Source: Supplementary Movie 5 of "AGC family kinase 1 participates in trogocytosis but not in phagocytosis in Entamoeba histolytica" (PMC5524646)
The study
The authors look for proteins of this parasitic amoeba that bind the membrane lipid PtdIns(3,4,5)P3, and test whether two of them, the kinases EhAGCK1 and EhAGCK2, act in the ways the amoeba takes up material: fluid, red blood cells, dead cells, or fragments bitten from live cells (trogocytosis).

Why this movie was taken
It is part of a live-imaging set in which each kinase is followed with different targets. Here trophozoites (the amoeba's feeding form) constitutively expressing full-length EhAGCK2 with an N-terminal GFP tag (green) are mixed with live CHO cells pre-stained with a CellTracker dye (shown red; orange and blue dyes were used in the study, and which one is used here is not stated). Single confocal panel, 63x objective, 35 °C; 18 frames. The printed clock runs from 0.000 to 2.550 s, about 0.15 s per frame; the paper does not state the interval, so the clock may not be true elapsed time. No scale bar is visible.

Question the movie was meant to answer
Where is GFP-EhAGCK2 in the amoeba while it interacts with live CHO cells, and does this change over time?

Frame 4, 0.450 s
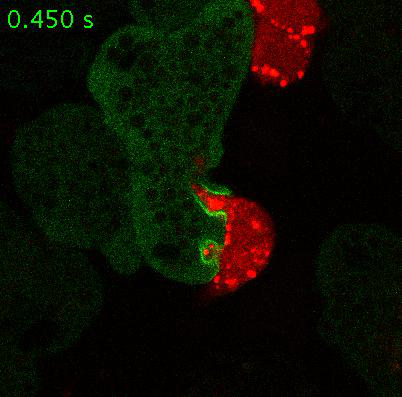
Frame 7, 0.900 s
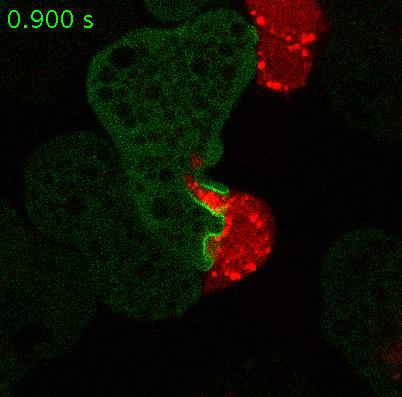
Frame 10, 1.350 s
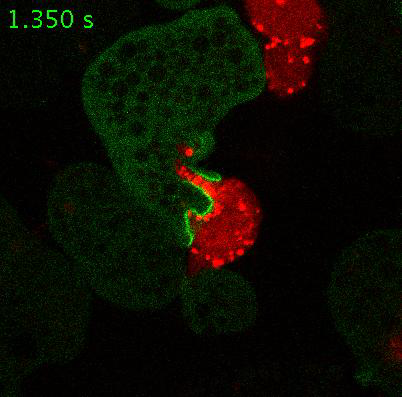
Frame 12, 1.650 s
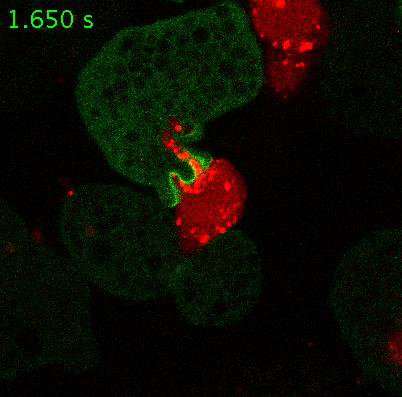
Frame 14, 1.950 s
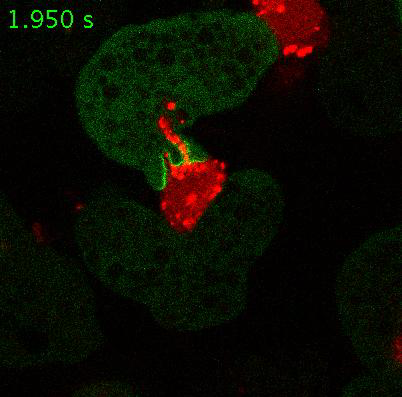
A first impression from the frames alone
Two neighbouring bites share one continuous EhAGCK2 domain along a lobe pushing into the prey. Seen: the weakly labelled flat membrane between the bites rises and becomes an unbroken kinase-lined convex lobe indenting the CHO cell, then fades. Trogocytosis is usually described as an invagination; here the kinase is equally strong on membrane convex toward the prey, so it does not simply follow inward curvature. Inference: one signalling domain may support several bites, with the lobe wedging prey cytoplasm into two flanking tunnels; alternatively two cups merely meet.

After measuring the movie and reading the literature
Kinase coat joins two neighbouring amoeba bites
In one filmed event, a kinase that first marks two side-by-side amoeba bites separately comes to line the bulge between them in one unbroken coat (as seen in one optical slice), then fades from the bulge but not from the outer lip.

What cannot be tested comes first: this is one event in one optical plane, with no lipid or actin channel, and none of the 4 other movies opened has a second pair of neighbouring trogocytic bites. Merger in three dimensions and its cause are therefore untested.

An Entamoeba trophozoite bites one live CHO cell at two places. At first GFP-EhAGCK2 lines a long first bite, and a small ring marks the second. The membrane between them touches the prey but is hardly labelled: 1.4-1.8 times cytoplasm in frames 1-6, against 4.3-4.9 at bite 1 (baseline 1.2-1.3). The gap is 16-25 pixels wide until frame 6, 9 in frame 7 and 0 in frame 8, and this survives 20 retracings per frame, three thresholds and a path that ignores green. From frame 8 a nearly unbroken coat follows tunnel wall, bulge, notch and outer lip. Convex membrane carries 0.94-1.18 times the label of concave membrane. The observation is real, and in this event the kinase does not simply follow inward curvature.

Two parts need changing. The bulge fades mainly after the stated window, from 4.1 (frame 12) to 1.9 (frame 18), while the outer lip goes from 3.5 to 4.4; bleaching cannot do both. And the bulge is probably not a driven wedge: its tip nears the prey centre until frame 8, then recedes, while the notch deepens from 33 to 48 pixels from that centre. A ridge left standing between deepening bites fits better; this is inference.

The best explanation is ordinary: EhAGCK2 marks active contact membrane and rims, and two close zones join. Bright rounded lips occur beside single tunnels, and a coat crosses a convex ridge in Movie 7. Contact alone is insufficient. Against automatic joining, Supplementary Fig. 17b shows two neighbouring labelled contacts with a weaker stretch between them. The chief rival is optical section: the second bite first appears as a closed ring, and the authors say tunnels keep shifting planes.

Fig. 7d prints the movie from frame 7, so the closed coat is in print, but the earlier separate zones are not. The text states contact-site and tunnel enrichment and the scheme shows one bite; I found no mention of joined zones. In Dictyostelium, PIP3 is not raised at curved necks, and one PIP3 domain can support successive closures. What remains new is the two-to-one sequence and its selective fading: a new case of a known kind, of modest interest. The printed clock should not be used for rates; a sister figure is stamped at 3.12 s per frame.

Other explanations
1) Change of optical section (about 20%): the zones may already have been joined above or below. For: the second bite appears as a closed ring in frames 2-3 and opens to the boundary in frames 4-7; the authors say tunnels 'keep shifting the planes'. Against: the gap narrows progressively, 25, 19, 16, 9, 0 px, at a sharp boundary. It leaves the continuous coat but removes the timing of merger. 2) One signalling domain organising both bites with the lobe as an active wedge (about 10%). For: unbroken coat; tip approaches the prey centroid in frames 3-8. Against: zones start separate; the tip then recedes while the notch deepens; lobe and lip diverge. 3) Optical overlap, bleed-through or display effect (under 5%): slope about 0.02, no saturation, lobe coat several pixels from the tunnel's far wall in frames 8-10. 4) Simple following of inward curvature: disfavoured, convex/concave 0.94-1.18 in 6 frames of this one event.

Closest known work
Nearest: PMC5524646 (source, opened): same protein and the same event printed; reports contact-site and tunnel enrichment. Left as new: the two-zones-to-one sequence, equal label on the convex lobe, and its selective loss. PMC9122207 (opened, passages): EhPTEN1 gathers around the trogocytic tunnel region, 'not always in close proximity'; different protein, no joined bites in the passages read. PMC11642994 (opened, passages): biochemistry of EhAGCK1/2; restates transient presence at uptake sites; no joined bites in the passages read. PMC3022777 (opened, passages): in Dictyostelium cups PIP3 is not raised at concave particle necks where actin gathers; same point that PIP3 need not follow curvature, but one cup on rigid yeast. PMC7614961 (opened, passages): Dictyostelium PIP3 domains expand, split, and support successive basal closures; same principle of one patch serving several uptake events, but macropinocytosis and PIP3 itself. PMC5154761 and PMC7416115: search openings only.

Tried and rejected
Active wedge: only a short tip approach, then recession. Tracking prey texture for a prey-fixed frame: correlations fell to 0.47 and the prey rotates, so not used; for the record it gave cumulative tip displacement up to 15 px downwards relative to the prey by frame 8 and back to 3 px by frame 11. Saturation, repeated frames and bleed-through rejected. 'Convex is always brighter' not claimed: frame 8 ratio 0.94, and label-curvature correlation runs from -0.36 to 0.65 in frames 7-13. Cannot be run on these data: z-drift or 3D continuity (one plane), PIP3/actin order (no channel), inhibitor sensitivity, repeat of the merger (no second pair of bites).

